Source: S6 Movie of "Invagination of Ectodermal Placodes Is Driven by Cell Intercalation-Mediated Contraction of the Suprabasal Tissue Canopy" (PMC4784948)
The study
The authors ask what cells and forces do as a placode, a local thickening of an epithelium, invaginates into the tissue below. They use mouse embryonic molar tooth primordia, cultured as frontal slices about 250 µm thick.

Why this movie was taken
It is a close-up live view of individual epithelial cells in an E12.5 slice, with no cut or inhibitor described. Tamoxifen-induced Cre in mT/mG mice gives membrane GFP in a random subset of cells, shown here in grey; dark areas may hold unlabelled cells. Confocal imaging, 20x objective. Two panels: left, a region near the centre of the invagination; right, a region at its side, called the shoulder. Red arrows that appear in later frames were added by the authors. 25 frames; no clock or scale bar is seen in the frames supplied. The interval is not stated for this movie; companion movies used 8 min per frame, and the related overview lasts 3 h.

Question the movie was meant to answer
How do the shape, position and contacts of labelled epithelial cells change over time, if at all, in the central and shoulder regions?

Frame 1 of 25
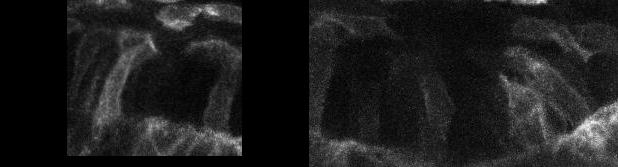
The molar placode at E12.5 is a thickened oral epithelium beginning to sink into the jaw mesenchyme. Its basal cells are tall columns anchored by their basal ends to a basement membrane. Suprabasal cells lie above them, keep contact with one another through cadherin junctions, and have no basement membrane contact. Bending could come from apical constriction or basal widening of the columnar cells, from contraction of the suprabasal layer, or from pushing by the mesenchyme. Mosaic membrane GFP outlines single cells, so their shape, lean and neighbour contacts can be followed to help separate these possibilities.

At the start, the central region holds tall columnar cells standing on the densely labelled tissue below, probably mesenchyme. Two of them bend at their upper ends toward each other across a dark gap that probably contains unlabelled cells, and flatter, probably suprabasal, cells lie just above. In the shoulder region, where the tissue boundary rises, cells lean strongly, their upper ends displaced from their bases toward what is probably the placode centre. The epithelium is thus already bent and its cells polarised in shape. A single frame cannot show whether these tips are actively reaching inward or are passively tilted by the fold.

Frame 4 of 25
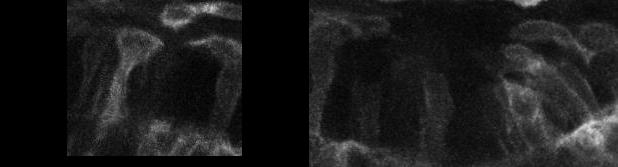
In the central region, the upper end of a columnar cell becomes a broad head pointing across the gap, while the stalk just beneath narrows by about a quarter. In the first two steps this head is a closed, box-like profile with a membrane across its base; only in the last step does it run smoothly into the stalk as a wedge. So it may be one cell remodelling its upper end, or a small cell already seated on a column and overlapping it in this plane. If it is one cell, widening here is the opposite of apical constriction, and could come from a protrusion gripping neighbours or from cytoplasm or a nucleus moving upward; membrane GFP alone cannot separate these. The facing cell keeps its tip extended while its body shifts away from the gap, and the two tips have not clearly met. The suprabasal cell above briefly becomes more compact, then flattens again, so this layer is also changing shape.

The shoulder panel repeats the same image until the last step, so it says nothing about cell stability before then. The cells keep their inward lean when sharper outlines and a rounded profile then appear, probably partly from a focal shift, so active reaching remains unproven there.

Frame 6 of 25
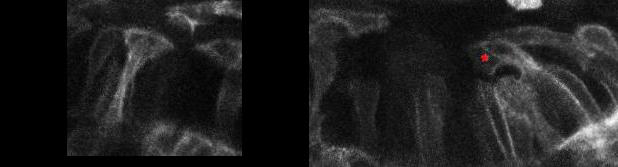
The shoulder cells are now probably extending their upper ends toward the placode centre while their bases stay put. A labelled leading edge spreads inward over both steps, the authors' red mark lies beside it, and the tissue boundary at the base hardly moves. Drift of the whole tissue therefore cannot explain the advance, which supports active reaching more than the last interval did. Long curved membranes still run from the upper region to the base, as expected of anchored, elongating cells. Some sharpened or newly visible membranes suggest a focal change, so part of the advance may be cell entering the plane.

In the centre, the wedge-headed cell keeps its broad head on a thinner stalk. Its head and the facing tip shift the same way, so their gap narrows only slightly; the facing tip thickens into a wedge too. A suprabasal cell above sharpens into a point aimed at that gap, possibly probing for contact, though no junction is visible.

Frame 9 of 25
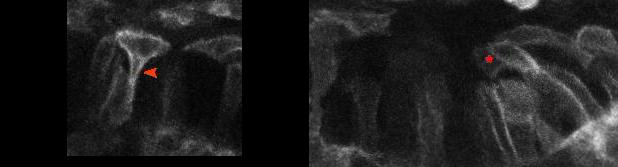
In the central region, the wedge-headed cell concentrates its width at its upper end while its neck thins. By the end, a sharp triangular outline encloses a darker interior, and the authors' arrow marks the narrowed junction with the stalk. The stalk also swings upright, its lower part shifting toward the gap while the head's tip stays in place. This could reflect cell contents moving upward or neighbours squeezing the neck; sharper focus may exaggerate it.

The facing tip flattens and advances, most clearly in the second step, so it does most of the gap-narrowing. No contact is visible. A faint upright membrane appears below the gap, supporting the idea that cells fill this dark space. The pointed suprabasal process is lost within one step, so its probing was transient at most.

In the shoulder, the starred cell keeps edging toward the placode centre over the first two steps, and two profiles can now be told apart: the starred leading one and another just behind it. The last image appears to show a retreat, but its whole field, not just these tips, matches the interval between frames 5 and 6, so it is almost certainly an earlier time point shown out of sequence. It gives no evidence that the cells pulled back; placed in order, it makes the inward advance smoother.

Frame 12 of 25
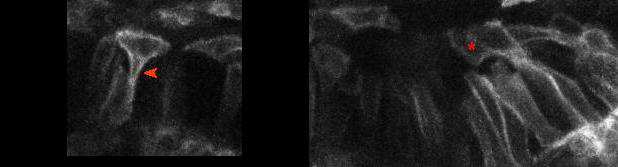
The shoulder cells are probably extending their upper ends toward the placode centre while holding on at the base. Measured from the in-sequence image two steps before this interval's first, the starred leading end hardly moves in the first step, then gains ground in each of the next two, most in the last, while the basal boundary shifts only about a tenth as far. The large jump in the first step comes mainly from the out-of-sequence image before it, so neither its size nor the sudden sharpening reflects cell behaviour. Neighbouring columns tilt the same way, their tops moving further than their bases, so the inward lean is a group behaviour. The flat cell on the opposite side moves slightly the other way, toward the starred cell, which argues against whole-slice drift. In the salivary gland placode, epithelial cells likewise send apical protrusions toward the centre while staying attached to the basal lamina (PMC7217937).

The leading end broadens ahead of a second profile, with a narrow stalk behind, and a rounded labelled profile emerges in the dark space beneath, perhaps the top of the underlying cell. Coordinated protrusion or shear by contracting neighbours could both explain this.

The central image is unchanged, apparently held still, so it says nothing about cell stability there.

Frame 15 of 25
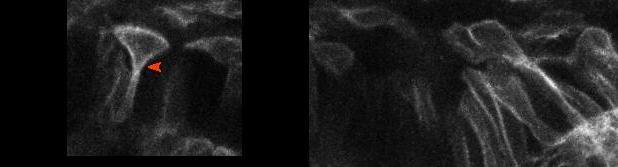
The inward-leaning shoulder head resolves into two neighbouring cells: the starred cell in front and a larger profile behind, separated by a membrane that sharpens step by step. The kinked stalk below them straightens and tilts further, and its two sides merge over a longer stretch, while its lower end stays near the basal boundary. A stretched, anchored stalk would look like this, as if cell contents had moved up into the leaning head. The leading tip gains little ground: it sends out a thin process in the first step, then withdraws it. The dark space above the underlying cell closes over the last two steps, so a focal change may contribute. The flat surface cell opposite extends toward this head, moving further than the shoulder tip does, so the gap narrows mainly from that side. A contracting suprabasal layer could do this, though no contact is visible.

The central cell changes only in the first step: its head fills out and rounds, and the point where its sides meet moves up, leaving a longer thin neck of unchanged width. The panel then repeats unchanged.

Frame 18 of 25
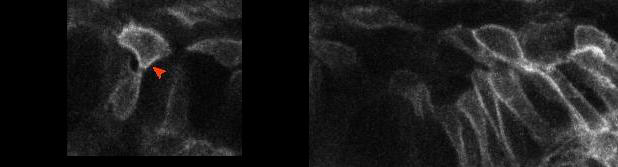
In the central region, the wedge-headed cell pinches at its neck to almost a point, leaving a compact head above a rounded lower lobe. The change comes in a single step, and the panel then repeats. A dark space, probably an unlabelled neighbour, now indents the cell beside the authors' arrow. Squeezing by neighbours, or the cell's own contraction, could produce this dumbbell as contents redistribute between the lobes. The cell may be detaching from its base, but the lobes still meet, and a focal shift revealing two overlapping cells also fits.

In the outer shoulder, a cell above the leaning columns is probably dividing. It rounds into a thick-rimmed sphere by the second step, and in the last step the sphere is gone, replaced by flattened profiles. In a nearby optical section of the same slice, this cell stays round for about half an hour and then splits in two, roughly perpendicular to the basal boundary. Such vertical divisions are known to supply suprabasal cells in the molar placode (PMC4760321).

Inward reaching stalls meanwhile. The starred cell's tip barely advances, and the cell behind it becomes a closed oval, while the starred cell's tail stretches beneath that oval toward the anchored stalk. A membrane linking the oval's base to its outer neighbour persists and sharpens, consistent with sustained contact. Nearer the placode centre, a column gradually gains a faint head pointing inward, by extension or by entering focus.

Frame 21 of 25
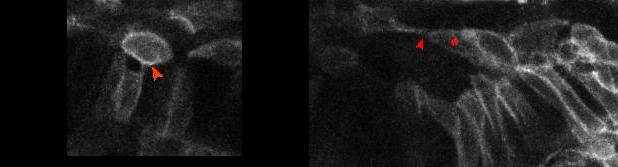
In the shoulder, the starred cell reaches inward along the surface and appears to meet the flat cell opposite. Its tip thins and advances, mostly over the last two steps, while the oval behind it, the basal boundary and the tops of nearby columns shift much less, so drift explains little of this. The opposite cell's thin process comes up to it, and by the end their membranes form an almost continuous bridge over the dark space, at the authors' arrow. The starred cell's tail still runs beneath the oval to the anchored stalk, so the bridge may link the roof to the shoulder's base. Such a link could transmit tension across the placode, as a contracting suprabasal layer would need, but membrane GFP cannot show a junction or force.

In the centre, the pinched head becomes a smooth, flattened oval in a single step, nearly separated from the column below by a dark gap. The cell may be leaving the basal layer, or two overlapping cells may have been brought into focus. A division at this moment is less likely, because this cell never rounded up, whereas the shoulder cell that divided stayed round through several images.

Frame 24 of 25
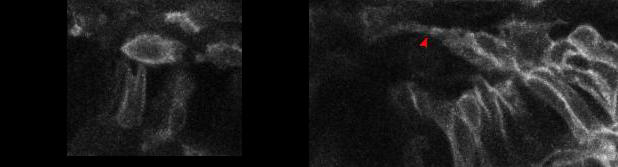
The central cell now lies as a separate, flattened cell in the suprabasal position, so departure from the columnar layer has become more likely. After an unchanged repeat, its head rounds, then stretches along the surface into a spindle, mainly toward the flat neighbour across the gap. Below it, the dark gap opens and the column ends in a forked, open top. Such a cell could join the suprabasal layer and intercalate there, although the link to the column could have left the focal plane, and two cells that were stacked from the start remain possible.

In the shoulder, the bridge becomes a firmer continuous strand in the first step and persists, supporting a lasting link rather than a brief touch. Its span does not clearly shorten, and nearby column tops move little, so contraction is not demonstrated here. The oval behind the reaching cell narrows in the last step. Over the outer columns, where a cell has just divided, a cluster of small rounded cells sharpens and changes shape; it probably includes the daughters settling among the suprabasal cells, though refocusing contributes.

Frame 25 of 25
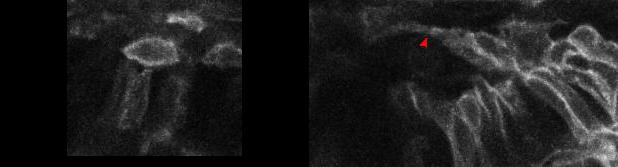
The central cell keeps its suprabasal position as a flattened, closed oval, so its separation from the column lasts through the final step. Its pointed outer end persists, but the end facing the flat neighbour becomes blunter, and that neighbour's faint process also fades. The stretching toward this neighbour seen in the last interval was therefore not sustained, or partly left the focal plane, and no lasting contact formed.

Beneath the oval, the column's forked top gives way to a narrower, leaning tip with a short membrane across it, almost touching the oval's underside. Two membranes facing each other suggest two adjoining cells rather than one pinched cell. That fits a cell riding above a column, whether it has just left the basal layer or was stacked there from the start; a thin link out of plane remains possible.

The shoulder panel is unchanged, apparently held still, so it adds no evidence that the bridge persists or shortens. Across the movie, cell shape and contact change clearly, but force is not measured.

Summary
The molar placode is a layer of columnar cells on a basement membrane, roofed by suprabasal cells. Bending could come from the columns, from roof contraction or from mesenchyme. Both panels match nearby optical sections of a companion recording of the same slice, with a clock and 8 min per image. The shoulder panel spans about 2.8 h; the central panel starts about 40 min later and spans about 2 h with held images, so the two are not synchronous. The shoulder image in frame 9 belongs between frames 5 and 6.

In the centre, a tall cell (frame 1) carried a box-like head (frames 2–3) that became a broad wedge (frames 4–6), narrowed at the neck (frame 9), pinched (frame 17) and from frame 20 appeared as an oval above a separate column. It kept this suprabasal position to frame 25, having briefly stretched along the surface at frame 24. This suggests departure from the basal layer, or a stacked pair of cells.

In the shoulder, cells leaned inward while their bases stayed near the basal boundary. The starred cell's tip advanced without real retreat to about frame 13, stalled to frame 18, then reached a flat cell opposite by frame 21, and the link persisted to frame 24. The flat cell also moved toward it. An outer shoulder cell rounded (frame 17) and probably divided. Pulling across the link would fit a contracting roof, but contraction was not shown.

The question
The movie answers this partly. Shape clearly changes: the central profile goes from column (frame 1) to wedge (6, 15) to separate-looking oval (21, 25), and shoulder cells lean and extend toward the placode centre (6, 15, 21). Position changes too: the oval lies suprabasally, and the starred tip advances many times further than the basal boundary while the flat cell opposite moves the other way, which rules out simple drift. Contacts change in the shoulder, where a membrane strand joins two surface cells (21, 24); centrally, head and column appear to part, and no lasting contact forms across the gap. Focal shifts, unlabelled neighbours, held images and one misplaced image limit tracking. Adhesion, force and the cause of invagination remain unmeasured.

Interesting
1. The central cell widens at its upper end before its neck pinches (frames 4–18). It may delaminate, as seen in incisor basal cells (PMC11192418), although in the molar stratification needs cell division (PMC4760321). I am moderately sure of the shape sequence, but not of delamination: two stacked cells also fit, while a division during the movie is unlikely because the cell never rounds up. Z-stacks with nuclear and basement membrane labels would decide.

2. A thin surface strand spans a dark space between shoulder cells (frames 21–24). It may be a load-bearing cell–cell link that lets the roof pull the shoulders inward. I am fairly sure of the strand, unsure of its function. E-cadherin and myosin imaging, with laser cutting of the strand and measurement of recoil, would test this. In salivary placodes, Arp2/3 inhibition reduces apical protrusions and invagination (PMC7217937), so the same test here would show whether reaching is needed.

3. A shoulder cell rounds (frame 17) and is replaced by smaller profiles (frames 18–24); a nearby section shows it splitting roughly perpendicular to the basal boundary. Such a division could place a daughter in the roof while it stays linked to its basal sister, as proposed for the molar (PMC7217937). I am confident of the division, less so of the daughters' fate. Following both daughters in 3D with a nuclear label, with and without a proliferation block, would test it.

